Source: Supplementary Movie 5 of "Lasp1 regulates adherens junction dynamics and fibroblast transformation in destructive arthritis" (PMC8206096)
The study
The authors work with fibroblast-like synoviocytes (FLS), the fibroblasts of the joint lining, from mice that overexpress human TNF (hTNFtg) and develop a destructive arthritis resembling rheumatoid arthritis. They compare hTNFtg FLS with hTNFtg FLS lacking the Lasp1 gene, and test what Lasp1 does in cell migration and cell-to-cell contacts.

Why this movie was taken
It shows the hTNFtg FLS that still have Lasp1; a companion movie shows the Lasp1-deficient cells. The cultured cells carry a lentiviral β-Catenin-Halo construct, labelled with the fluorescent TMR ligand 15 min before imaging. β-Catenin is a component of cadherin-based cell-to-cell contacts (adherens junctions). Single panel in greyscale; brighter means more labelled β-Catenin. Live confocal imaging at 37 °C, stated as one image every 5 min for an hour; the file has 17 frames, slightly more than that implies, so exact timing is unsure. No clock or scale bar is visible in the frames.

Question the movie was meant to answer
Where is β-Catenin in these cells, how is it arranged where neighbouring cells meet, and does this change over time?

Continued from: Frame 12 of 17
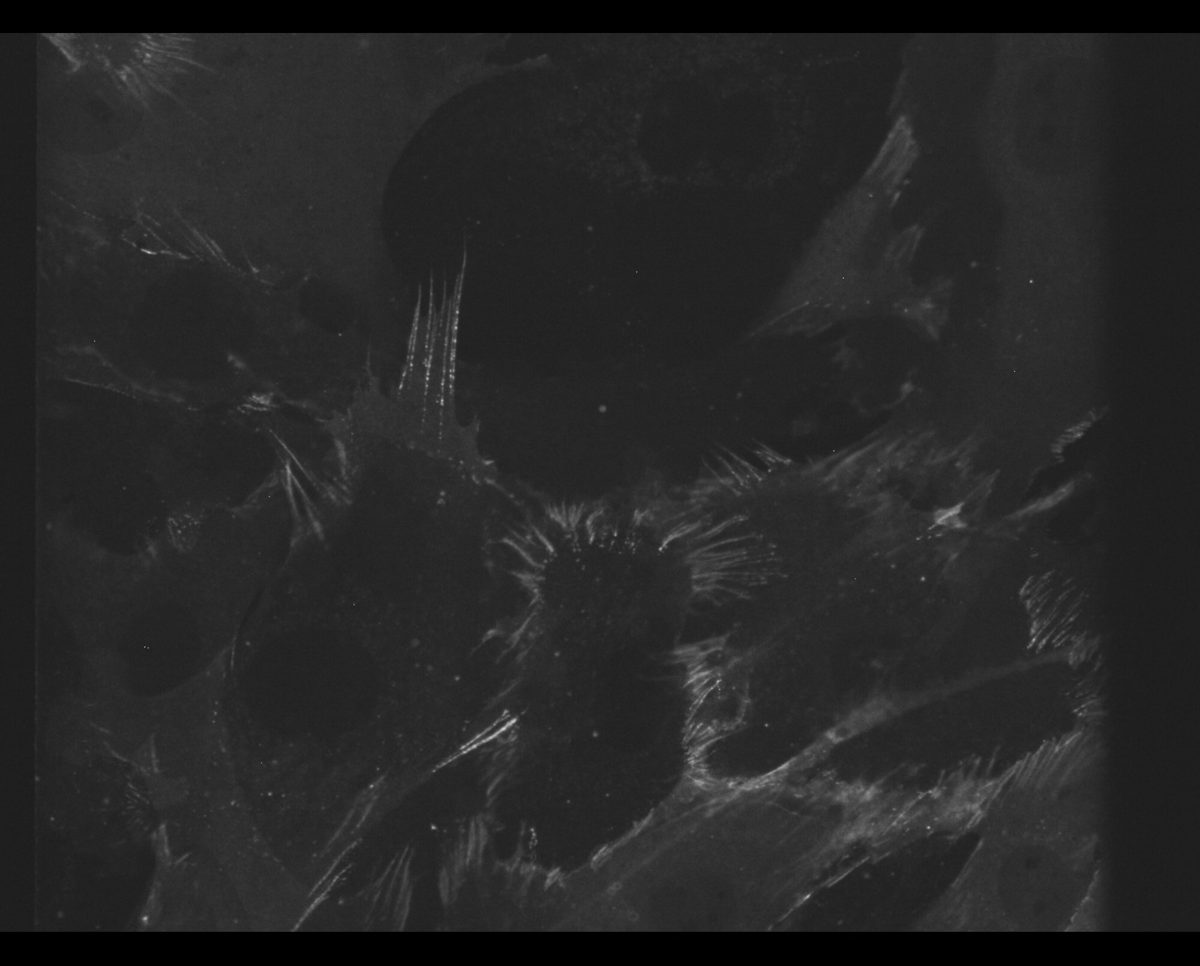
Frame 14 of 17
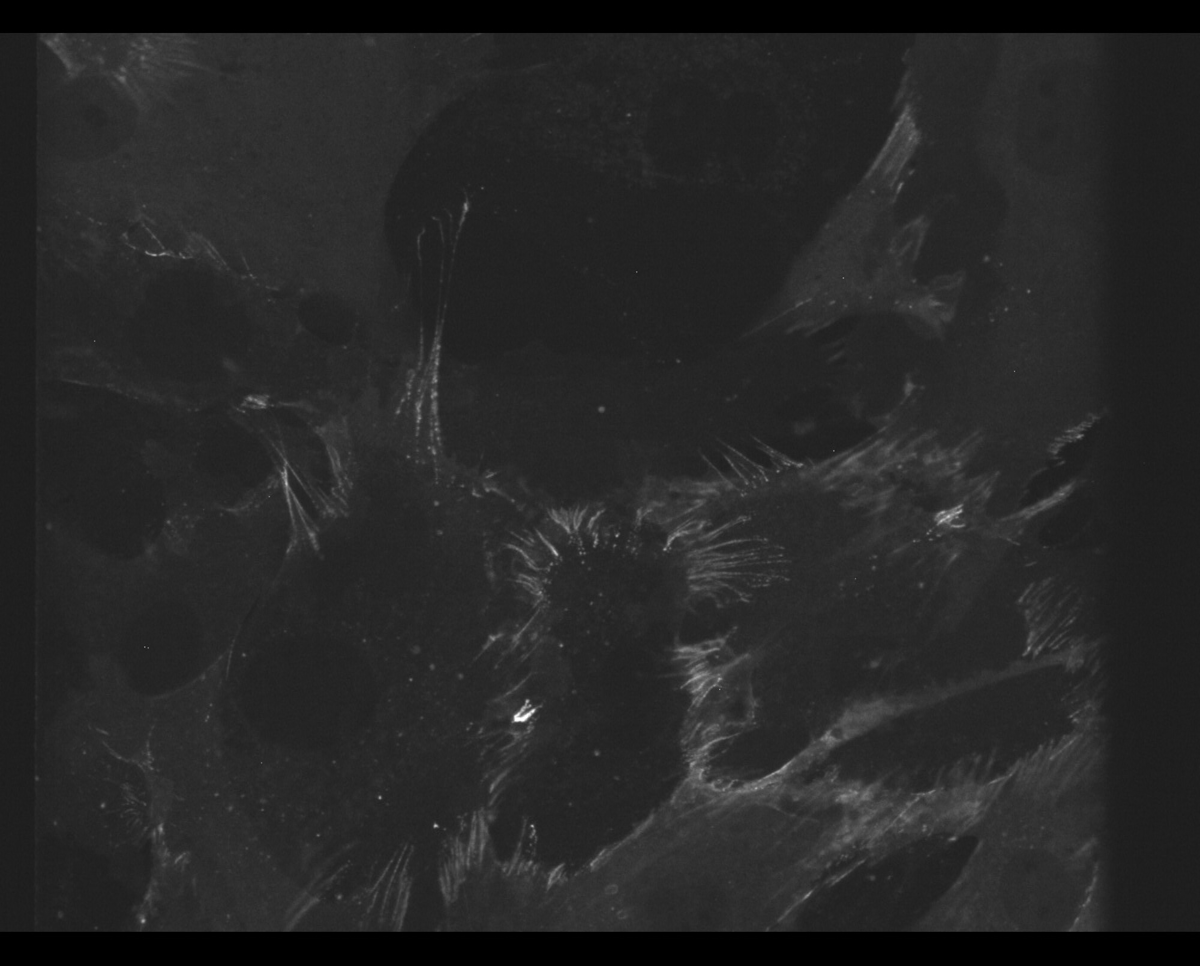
The fibroblasts abruptly reorganise two long junctions, both on the same neighbour to the left of the central cell. At first the paired streaks on the central cell's flank only slim further. Then they collapse into a short, intensely bright cluster at the end nearest the central cell, less than half their former length. Total β-Catenin signal around that flank hardly changes, so existing protein was probably packed into less space rather than newly recruited. Much of the aligned streak along the process below also disappears and its margin is no longer visible. A loaded tether that released at its far end and recoiled would explain this; local junction clustering remains possible.

In the same last step, the streaks on the large dark cell's border bunch into a narrow sheaf, the neighbour's sheet beneath them draws back and the lobe below largely vanishes. The streaks' far ends, meanwhile, shift the other way, reaching farther over the dark cell as thin, hooked strands. Small puncta on the dark cell near them jump in the same direction, several times farther than in the step before for some. Both cells therefore move apart at once, so withdrawal of one margin is not the whole story; probably tension across this contact was suddenly relieved, with a few strands left bridging it.

The fan and most blunt-end streaks keep their layout, so this is not general loss of adhesion. These two contacts held for many frames, then reorganised within one.

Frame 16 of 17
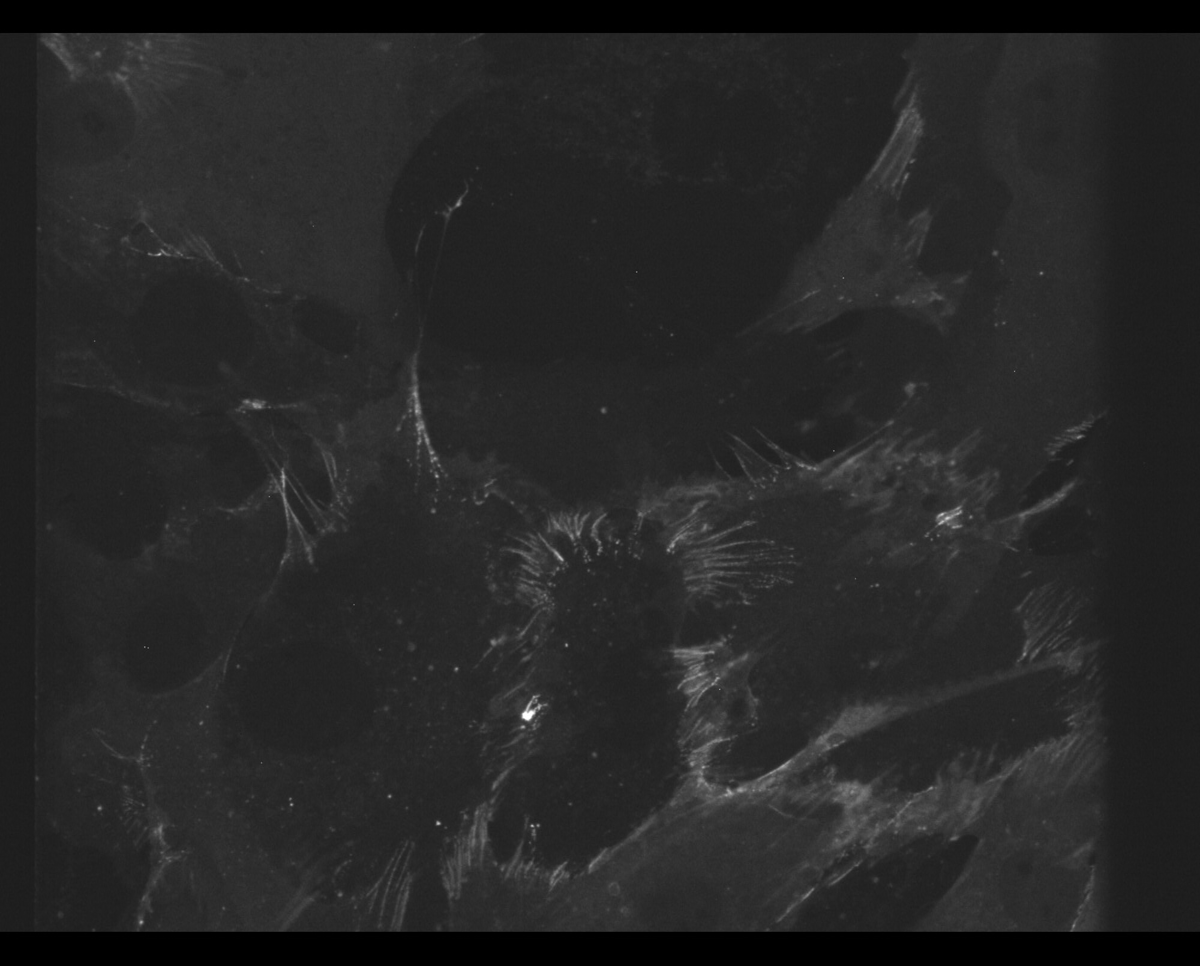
The fibroblast on the left keeps withdrawing from the large dark cell while staying tethered to it. Its narrow sheaf of β-Catenin streaks zips into a single tapering bundle, mostly in the first step. From the bundle's tip two very fine threads diverge over the dark cell: the clearer one ends in a small branched patch, the fainter one in a short curved streak. Both far contacts probably still hold while the margin retracts between its anchors, merging neighbouring junctions and leaving stretched strands. This supports the earlier reading of contacts drawn out as the cells part, now more slowly than in the abrupt step. A faint lobe also appears beside the bundle's base, then broadens and becomes ragged, probably a new protrusion.

The bright cluster on the central cell's flank persists as a knot of about the same size instead of spreading back or dispersing. That fits a released tether's remnant, but local clustering is not excluded, and β-Catenin alone cannot show whether it still bears load.

The fan on the other side and most blunt-end streaks hold their layout. On the shoulder above the knot, however, the fringe fills with closely spaced short spokes, so junctions there are rearranging, perhaps as the neighbour's margin resettles after the release.

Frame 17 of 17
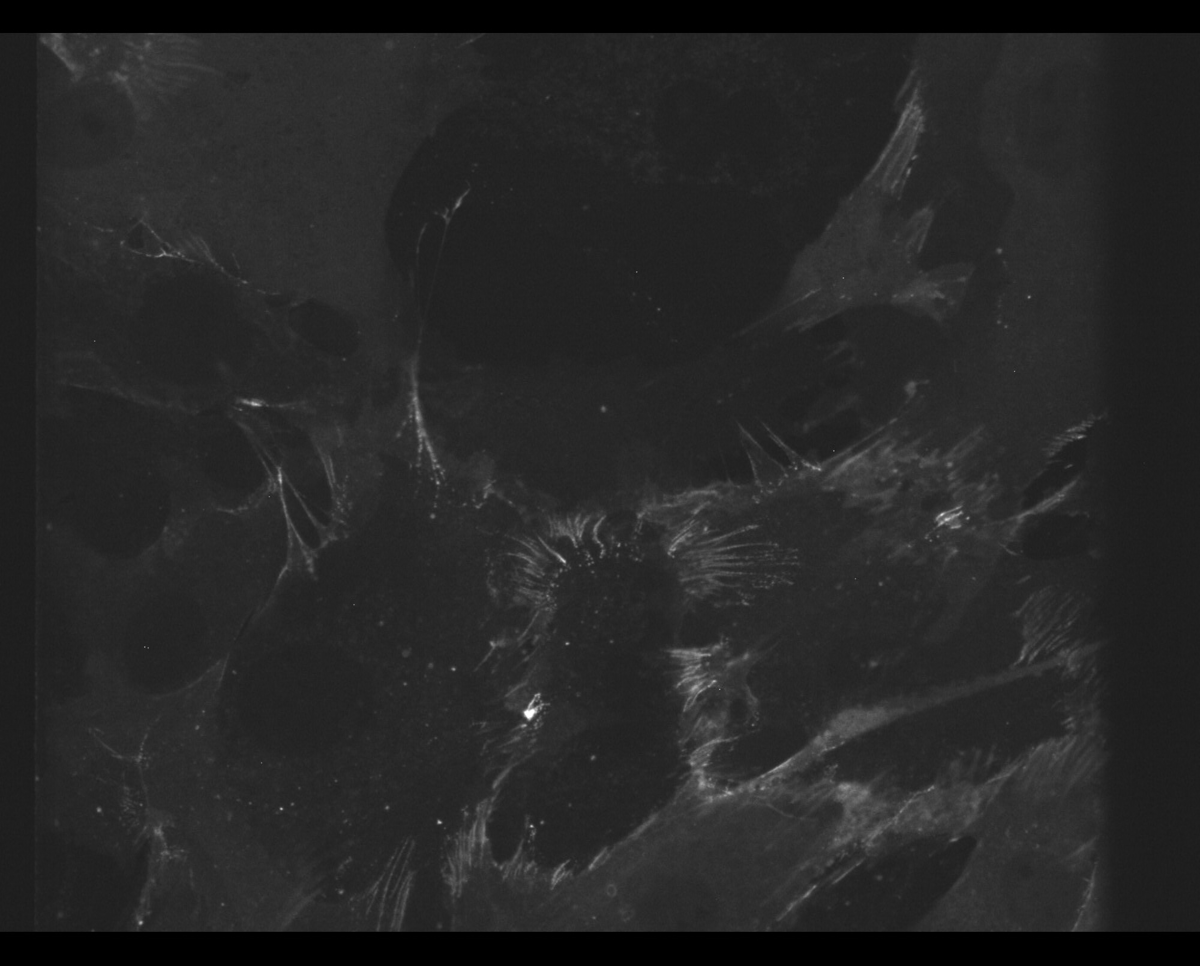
The fibroblasts end without another abrupt event: the tethers and clusters left by the recent reorganisation persist. The left cell's fine β-Catenin threads still join its tapering bundle to the branched patch and to the curved streak on the dark cell, so these contacts have survived the retraction so far. The knot on the central cell's flank neither disperses nor spreads back, showing that the compaction lasts beyond a single step, though not whether it bears load.

Small margins keep moving. The faint lobe beside the bundle's base exchanges its ragged front for a rounded one without clearly losing area, so the protrusion is being reshaped rather than withdrawn. Farther left, the converging strands border a more clearly rounded opening, probably as membrane between anchored strands is drawn into an arc.

The fan and most blunt-end streaks keep their layout. Over the movie, these Lasp1-containing cells therefore combine persistent, finger-like junctions with local extension, bundling and occasional abrupt collapse. Whether Lasp1 sets that balance requires the knockout comparison.

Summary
These TNF-driven arthritic synovial fibroblasts are joined by rows of finger-like adherens junctions. In such junctions generally, cadherin–β-catenin complexes couple to actin through α-catenin, so streak direction probably follows pull across overlapping margins. Times are nominal, at 5 min per frame; the stated one-hour duration does not quite fit.

From 0 to 45 min (frames 1–10), the central cell's right-hand fan of β-Catenin streaks about doubled in length, mostly by frame 5, and the streaks over the large dark cell also roughly doubled. The fan reached about 2.7 times its starting length by the end, its tips moving outward while its inner ends moved in under the central cell. The opposite shoulder's inner ends moved inward too, so the overlaps probably widened. Meanwhile lobes extended and withdrew, and gaps opened and closed.

At about 65 min (frames 13–14), the left neighbour's two long contacts reorganised abruptly. One collapsed into a bright cluster on the central cell's flank. The other narrowed into a sheaf as the neighbour and the dark cell's surface recoiled in opposite directions. By 80 min (frame 17) the cluster remained a compact knot and the sheaf a taper with two fine tethers. Most other contacts persisted.

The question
The movie answers this partly. The brightest β-Catenin lies at cell-to-cell contacts, with a faint diffuse cytoplasmic pool and puncta; nuclei are no brighter than cytoplasm. Where neighbours meet, it forms parallel streaks at an angle to the border, some resolving into dots, rather than a continuous belt (frames 1, 5, 10). The general pattern persists, but individual contacts change: streaks lengthen (frames 1–10), then some bundle or collapse (frames 13–17). A focus excursion in frames 8–9 and uneven expression prevent reading brightness as recruitment or loss. Five-minute sampling misses how the collapse happened, and actin, cadherin and force are unlabelled. In the companion movie, Lasp1-deficient cells also carry β-Catenin at contacts, including some streaks and fine threads, but their borders look more irregular, with patches and open gaps. That agrees with the authors' description, yet one field each, uncounted, cannot establish Lasp1's role.

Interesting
First, the paired streaks on the central cell's flank slimmed before collapsing into a lasting bright knot, with little change in the local total signal. This could be recoil after a loaded tether failed. I am moderately confident of collapse, less so of recoil. Imaging every few seconds with actin labelled, cutting similar streaks by laser and inhibiting myosin would test it.

Second, the left neighbour's margin withdrew in the same step as puncta on the dark cell jumped away from it, while β-catenin-rich threads still reached the dark cell. The two-sided movement suggests tension was shared across the contact. The threads may resist detachment and guide the cell back, or be retraction fibres leaving junction material behind. The movement and threads are clear; their function is a guess. Labelling the two cells' cadherin differently would show whether both contribute.

Third, a triangular neighbour on the dark cell's opposite side steadily advanced its streaked tip along that cell's border (frames 1–17). It may use cadherin contacts for traction, though matrix adhesion could drive it. The advance is clear; its mechanism is uncertain. Imaging paxillin with cadherin-11, then blocking cadherin-11, would help separate these.

